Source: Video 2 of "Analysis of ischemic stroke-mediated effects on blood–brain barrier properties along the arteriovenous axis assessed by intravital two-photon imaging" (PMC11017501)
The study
The authors set up two-photon imaging through a cranial window in living, anaesthetised mice to follow blood flow, vessel integrity and vessel shape after an ischemic stroke. The stroke is made by injecting the light-activated dye rose bengal and shining a green laser for 20 min on the cortical branch of the middle cerebral artery (M2CA), to form a clot near its first branching point.

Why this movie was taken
It is a time lapse of the treated M2CA in the acute phase, apparently in a wild-type C57BL/6 mouse. Grey signal is FITC70, a 70 kDa fluorescent dextran injected into the blood. Yellow dashed lines outline the vessel; grey arrows give the direction of blood flow; the red arrowhead and red arrow each mark one branch. The printed clock runs from 75 to 82 min after stroke induction, about 1.7 s per frame. Scale bar 50 µm.

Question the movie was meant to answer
What is the state of blood flow in the two marked branches, and where is the tracer found inside and outside the vessel?

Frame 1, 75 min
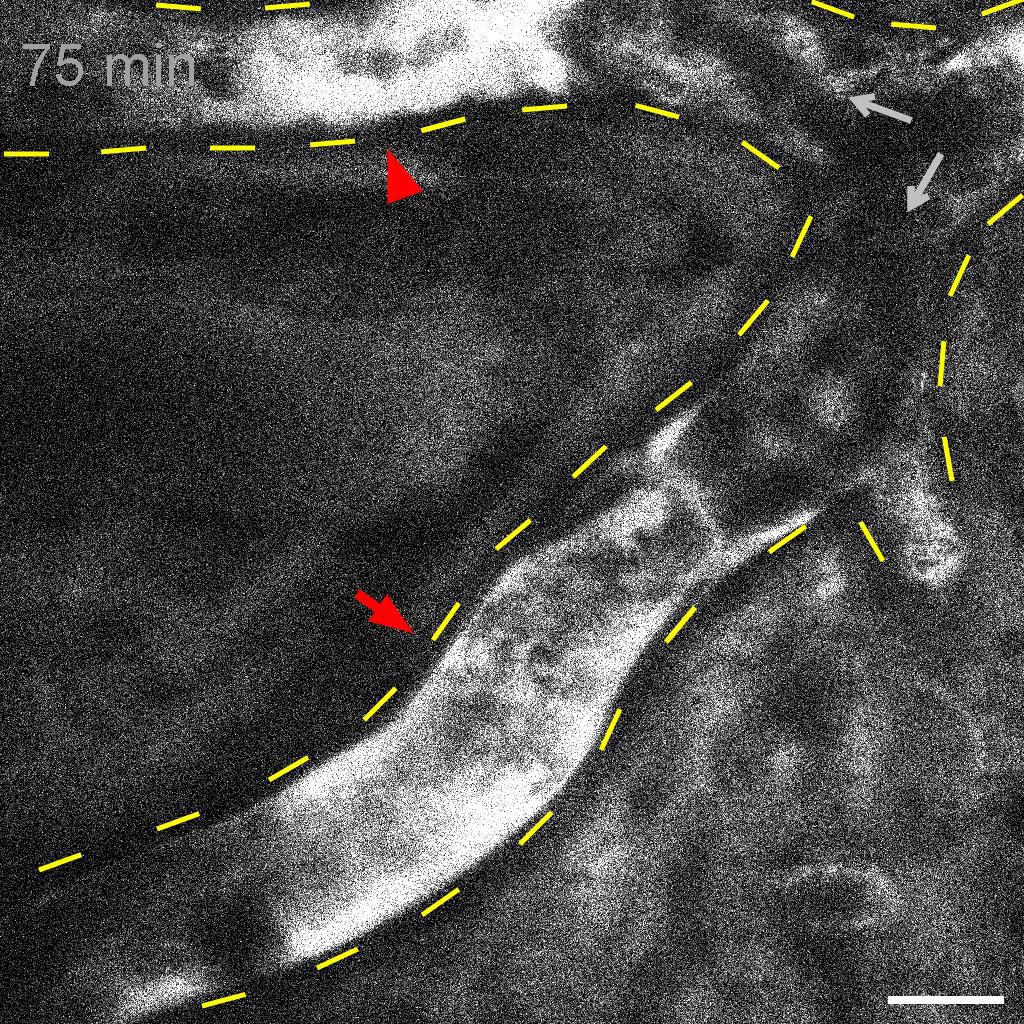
The M2CA is a surface artery that splits here into two daughter branches, which normally carry fast, pulsatile blood to the cortex. Its endothelium, sealed by tight junctions and wrapped in smooth muscle, normally keeps the 70 kDa dextran in the plasma. FITC70 therefore marks plasma, while blood cells and packed clot exclude it and appear dark. Light-activated rose bengal is known to produce reactive oxygen that injures endothelium and triggers platelet aggregation and fibrin formation. The movie tests whether blood still passes this injured fork and whether its wall holds the tracer.

At 75 min, the fork is largely tracer-poor within the outlined vessel, consistent with thrombus filling much of the lumen. In the arrow-marked branch, plasma begins abruptly beyond this dark mass, with thin tracer-filled slivers along the wall where the clot probably does not fully adhere. Farther along, dark patches mottle the plasma, probably clustered red cells; such resolvable patches suggest slow or stalled blood, since fast flow would smear them. The arrowhead branch also holds a bright plasma pool with a sharp edge toward the fork. A short tracer-filled stub, about 65 µm long, leaves the fork where the outline has a gap, so it is probably a small side branch rather than leaked dextran. Fainter, patchy signal outside the walls could be leaked dextran or out-of-focus vessels; one frame establishes neither leakage nor flow.

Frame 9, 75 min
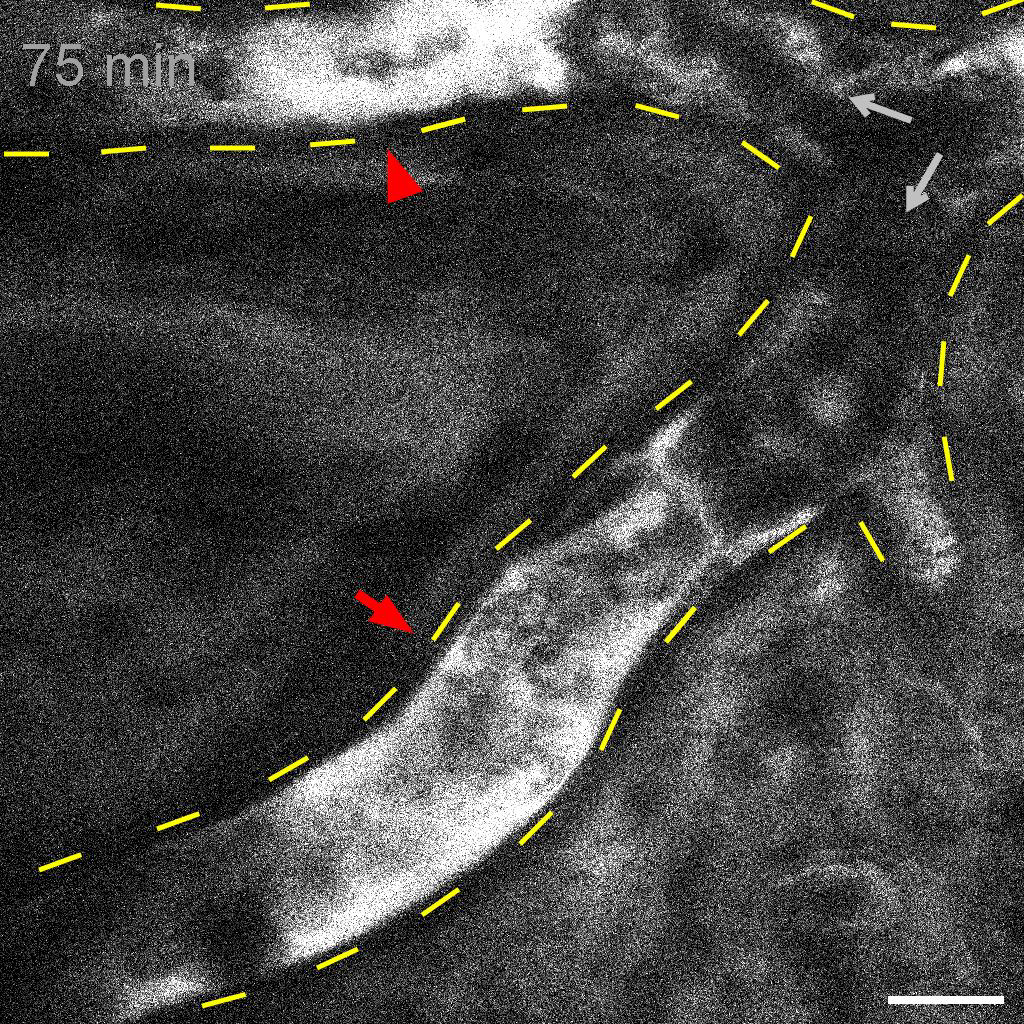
Blood in the arrow-marked branch is nearly stalled, but it still creeps away from the clot. Over roughly 15 s, plasma streaks and dark patches, probably clustered red cells, shift downstream at about 0.6-0.7 µm/s, some 10 µm in all, while the plasma column as a whole keeps its place between the clot face and the dark region farther along. Healthy pial arteries carry blood at millimetres per second or more, so this is thousands of times too slow to perfuse the cortex. Creep away from the fork fits a little plasma seeping through or around the clot, pushed by residual pressure. Collateral filling would be expected to run back toward the clot; slow relaxation of the trapped column is another possibility.

The clot face and the tracer slivers beside it hold their shape, so the plug appears firmly lodged. In the arrowhead branch, dark patches also rearrange within plasma whose sharp edge toward the fork stays put, suggesting similar near-stasis. Tracer outside the walls shows no clear rise, so leakage remains unproven.

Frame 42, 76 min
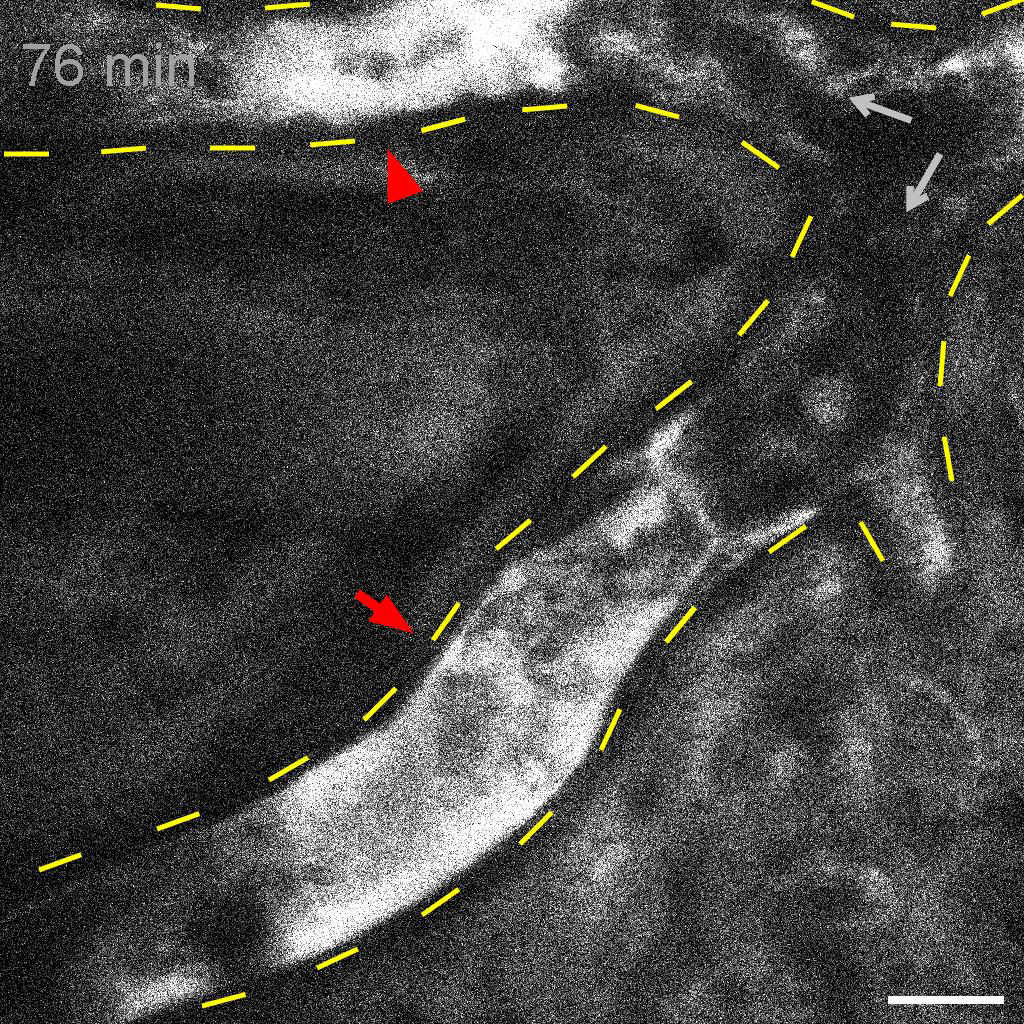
Blood in the arrow-marked branch keeps creeping downstream through an otherwise blocked vessel. Plasma streaks move away from the clot at about 0.5-0.8 µm/s, passing a rounded dark patch in mid-vessel and continuing toward the dark region farther along. The patch itself stays at the bend for about a minute, its outline sharpening as brighter plasma passes its clot-facing side. A patch that stays while plasma passes is probably a crowd of cells held against the wall, or just above or below the imaged plane, rather than cells drifting freely. At low shear, red cells are known to stick together through plasma proteins such as fibrinogen, leaving cell-poor plasma between them. This would fit the bright, persistent layer along the outer wall of the bend, although slow settling of cells could contribute.

The clot face and its wall slivers keep their shape, with no sign of the plug breaking loose, and the small side branch at the fork still holds tracer. In the arrowhead branch, the dark patches again rearrange inside a plasma pool whose edge toward the fork is fixed. The faint signal outside the walls fluctuates with what looks like small focus shifts but shows no sustained rise, so this minute gives no evidence of new leakage.

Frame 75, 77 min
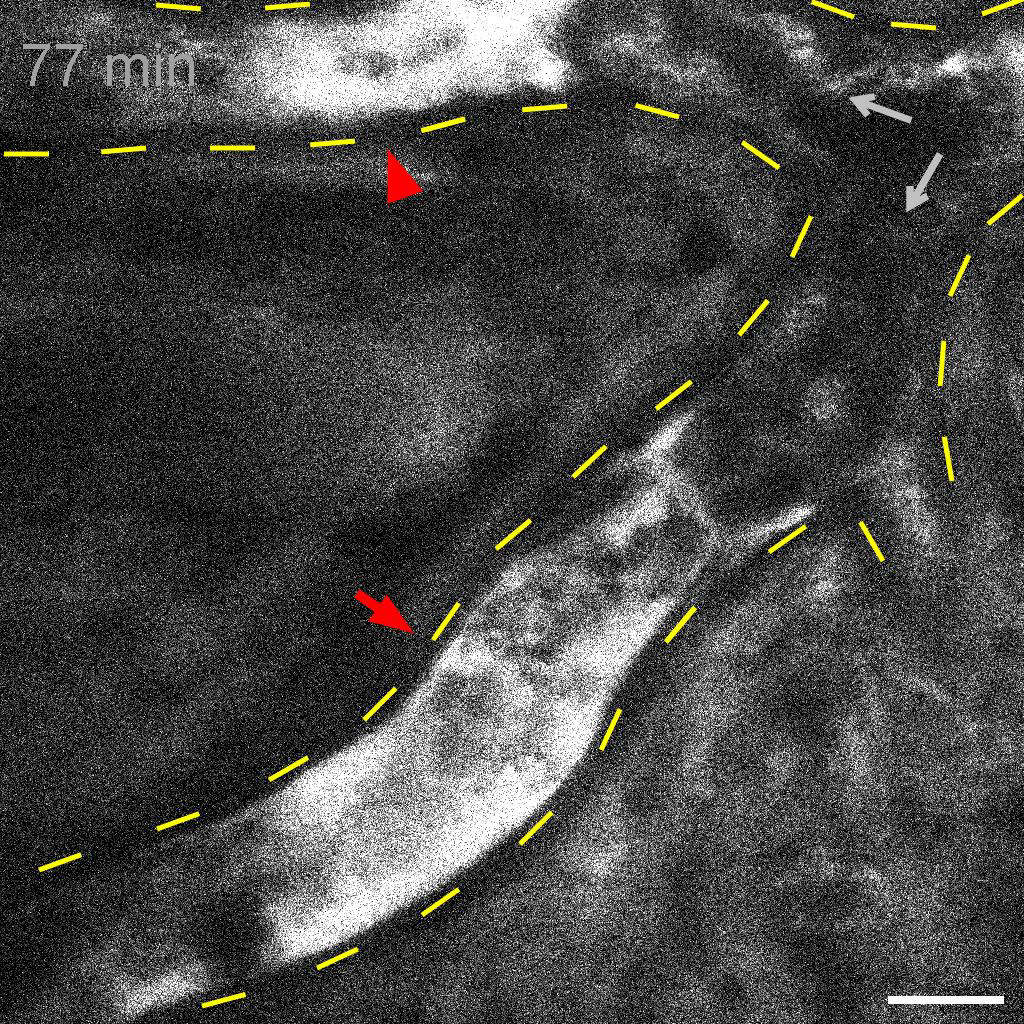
The arrow-marked branch still lets its blood creep forward, at about 0.5 µm/s, so a plasma streak advances roughly 30 µm in this minute. The streaks cross the region of the rounded dark patch, whose plasma rim sharpens and blurs as they go by, while the patch stays at the bend. By the scale bar the patch is roughly 35 µm across, so it must be many red cells rather than one. Fluid passing a fixed patch argues against an eddy carrying the cells around; cells crowded or stuck together in place fit better. Some mottling nearer the clot also moves downstream over a more fixed pattern, but right beside the clot no steady direction shows.

The small side branch at the fork begins to lose tracer: its bright far end darkens, leaving about 50 of its original 65 µm filled. Its plasma may be draining into the cortex, or cells may be moving in.

The clot face, its wall slivers and the dark region downstream hold position, showing no reopening. In the arrowhead branch, cells shift within plasma that still ends at the same edge. Tracer outside the walls shows no sustained rise.

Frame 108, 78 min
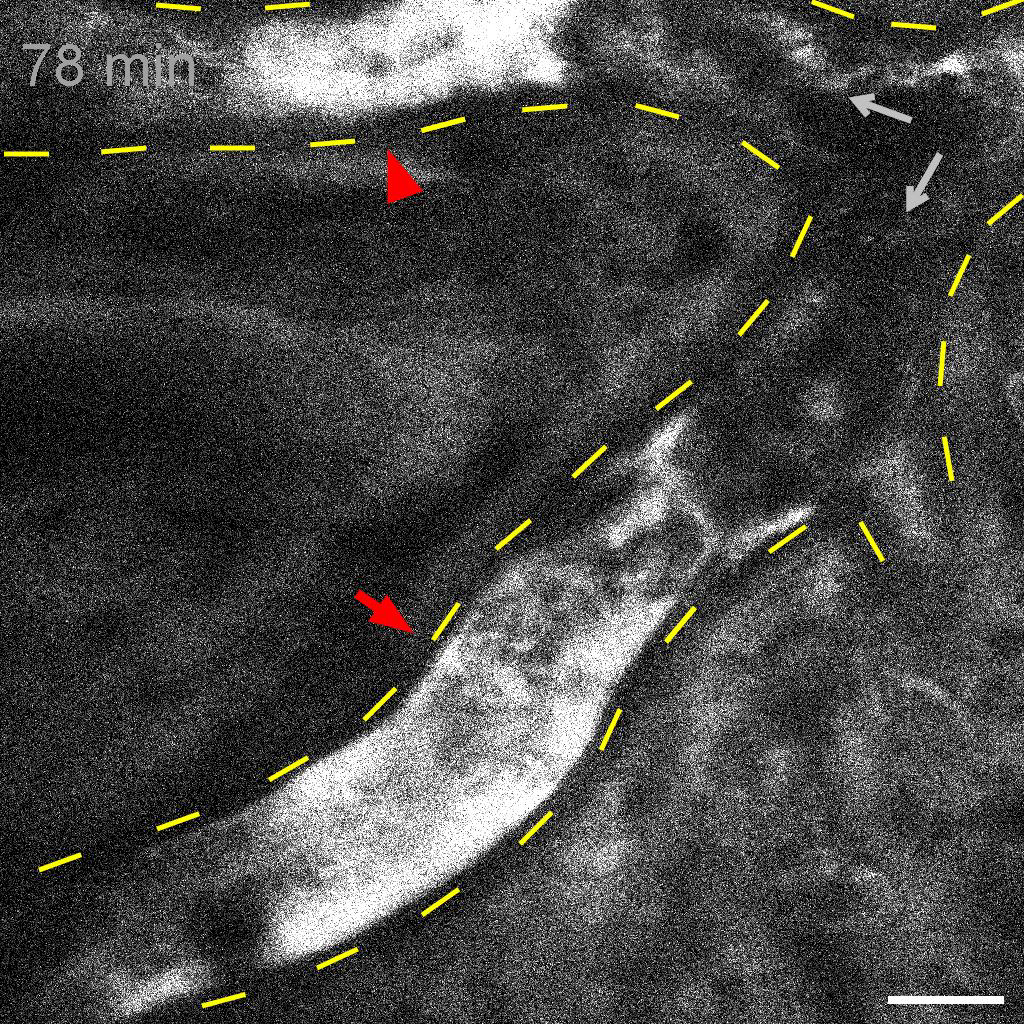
Blood in the arrow-marked branch keeps creeping downstream at roughly 0.45-0.75 µm/s, and that motion is what blurs the rounded cell-rich patch at the bend. The patch holds for most of this minute, then loses its outline near the end as brighter plasma streaks are carried across its clot-facing side. A darker core remains throughout, so the cells probably stay while plasma passes around or over them. The creep does not tell whether they are stuck together or only crowded.

Next to the clot, the plasma begins to draw away from the inner wall, and a tracer-poor wedge there grows by about two fifths. Clot or packed cells may be spreading along the wall, or a small focus change may be exposing a different slice. The main dark mass and the dark region downstream persist, so this creep is not useful reperfusion.

The side branch at the fork remains only partly filled. In the arrowhead branch, cell-rich bands also rearrange, while the plasma edge toward the fork stays fixed.

A faint band in the tissue between the branches comes and goes, as expected from small focus shifts; no tracer visibly spreads from either wall.

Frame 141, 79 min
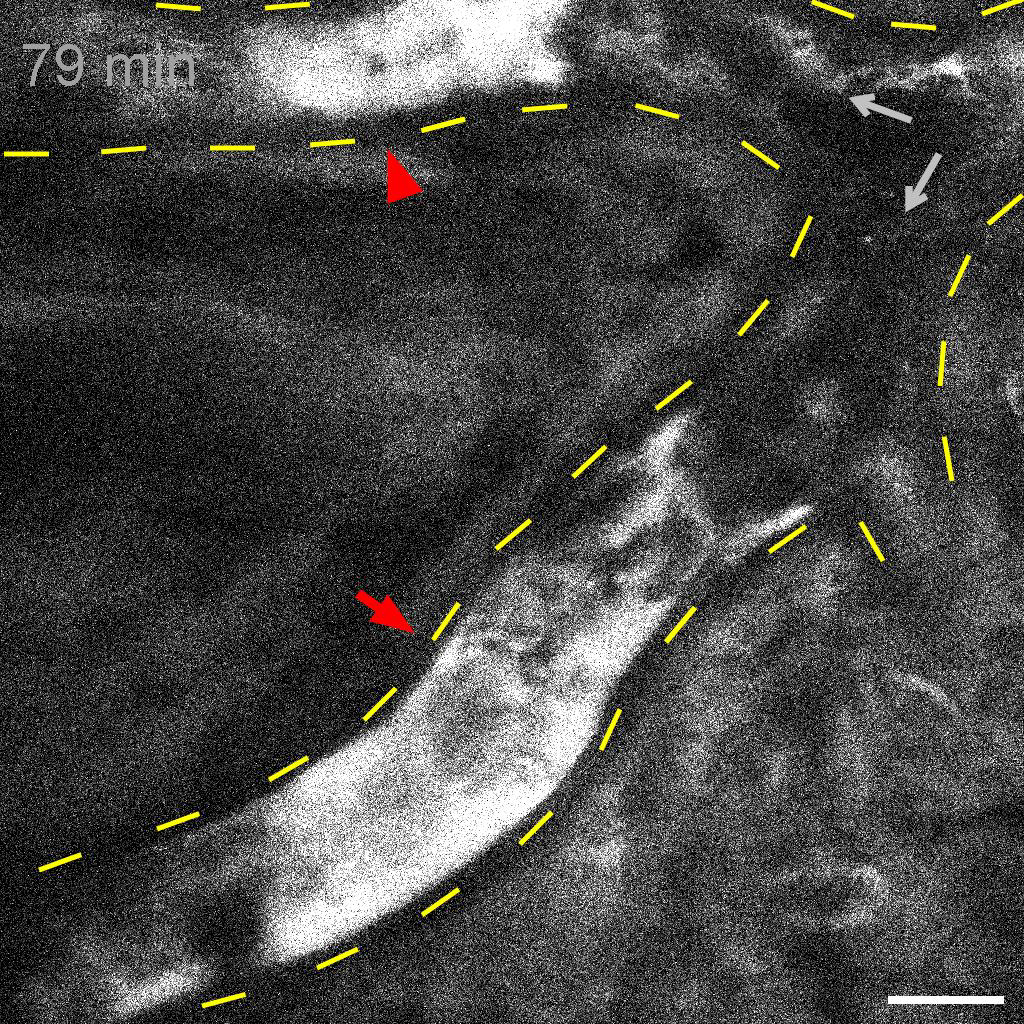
The arrow-marked branch is still blocked to useful flow, while plasma creeps downstream at about 0.5 µm/s and the rounded cell-rich patch regains its outline at the bend. The patch is ill-defined at first, firms up over the first tens of seconds, and ends as a grey disc rimmed by plasma. It returns because the bright plasma that crossed it has moved on; its core stayed in the same spot. That suits cells held against the wall or stuck together better than a circulating eddy. A narrow seam of bright plasma and dark cell clusters separates the disc from the mottled blood near the clot and keeps reshaping.

The tracer-poor wedge along the inner wall beside the clot enlarges from about 280 to 400 µm², and the small side branch at the fork shortens to about 25 µm of tracer-filled lumen. Clot or packed cells may be advancing in both places, or plasma may be draining from the side branch. Tissue structures sharpen during this minute, including a loop-shaped outline that is probably a small vessel, so a focus shift could contribute.

The dark mass at the fork, the dark region downstream and the plasma edge in the arrowhead branch persist. The band between the branches dims, which fits a focus shift better than dextran leakage.

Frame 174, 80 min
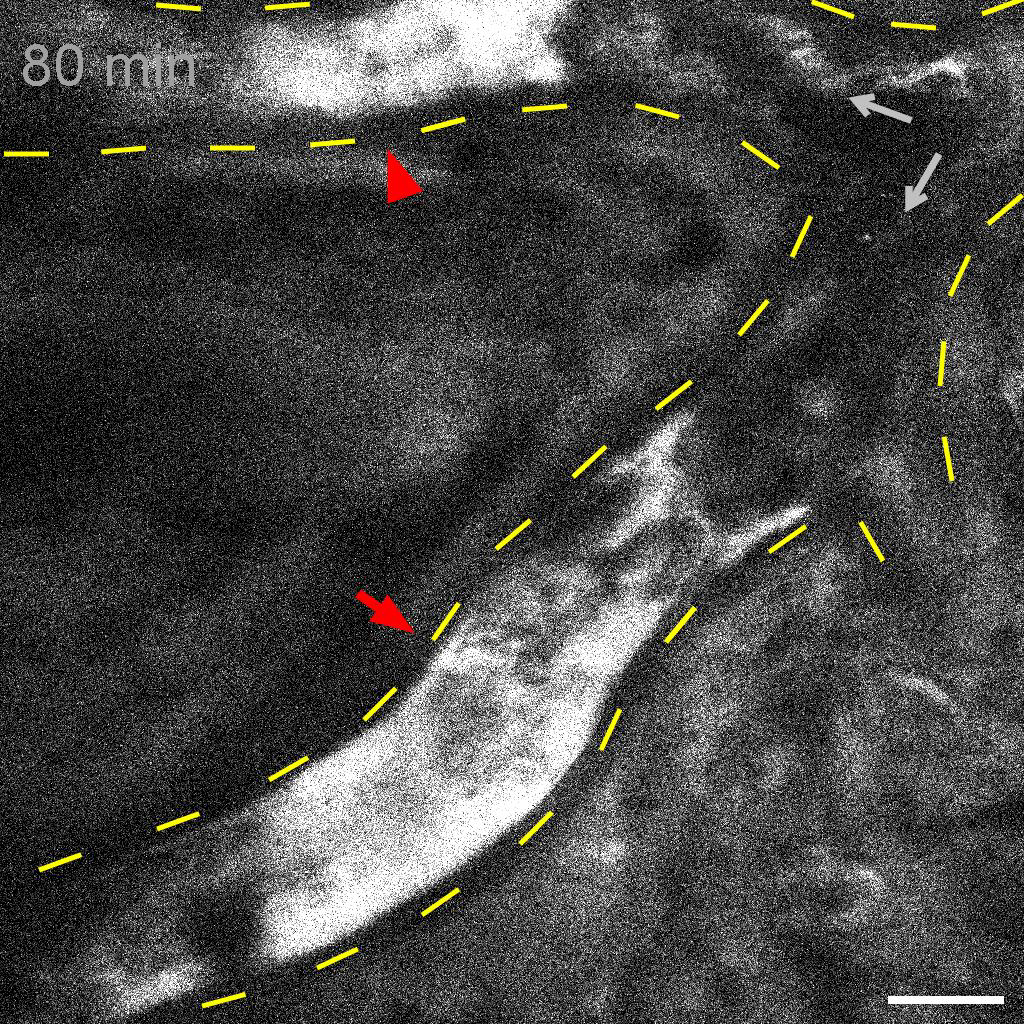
The arrow-marked branch remains occluded, with only a slow downstream creep of about 0.4-0.5 µm/s in the plasma beyond its bend. The cell-rich disc keeps its place and plasma rim throughout, its contrast only rising and falling. The narrow seam of plasma and dark clusters above it, and the mottled blood toward the clot, keep reshaping. As plasma slips past, the lumen beyond the disc is brighter and less mottled than at 75 min. Cells may be held back at the clot while plasma moves on, or they may be settling out of the imaged plane.

Beside the clot, the tracer-poor wedge along the inner wall goes on enlarging, and the tracer sliver there starts to send out a side prong toward the wall. Plasma may be opening a cleft while the clot retracts, or packed cells may be dividing the space. The dark mass at the fork and the downstream dark region persist.

In the arrowhead branch, cells rearrange behind the same plasma edge. Faint structures in the tissue brighten and dim, but tracer outside the walls shows no lasting gain, so neither useful reperfusion nor fresh leakage is visible.

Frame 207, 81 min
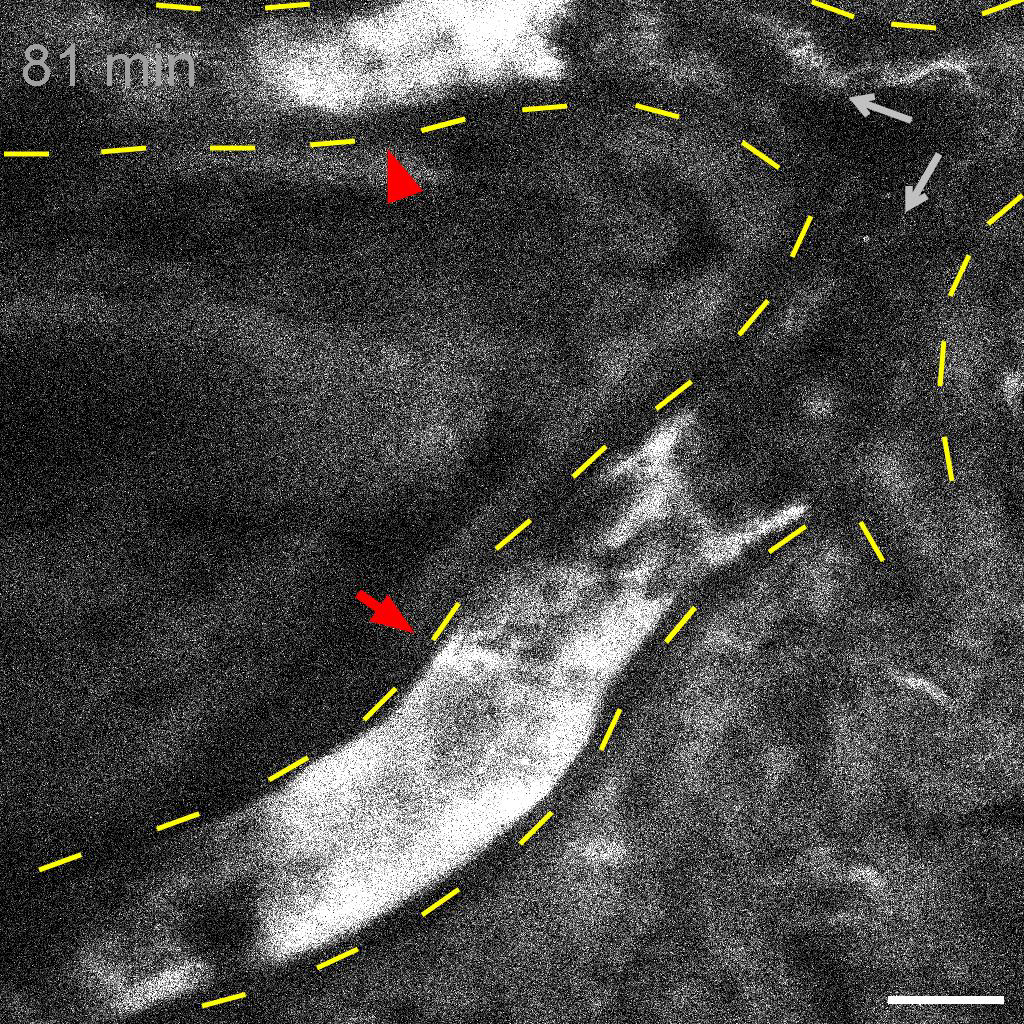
The arrow-marked branch stays blocked, and its slow downstream creep weakens to about 0.3-0.4 µm/s. The layout is familiar: mottled cells toward the clot, a shifting seam, then the cell-rich disc at the bend. The disc softens and firms without leaving its place, probably as plasma slips past its edges, or as it lies slightly off the optical plane.

The space beside the clot face is changing more steadily. A rounded, cell-rich pocket slowly pales as plasma enters it or its cells leave the plane. The tracer sliver on the inner wall now carries a distinct side prong, and the tracer-poor wedge beside it, about 500 µm², is still growing. Plasma is probably finding clefts between wall, clot and packed cells, but no open channel crosses the fork, so this is not recanalisation.

In the arrowhead branch, the edge toward the fork is unchanged, while the downstream end of the plasma pool begins to fade, probably as cells collect there. Faint bands in the tissue between the branches shift in contrast, but no tracer front spreads from either wall.

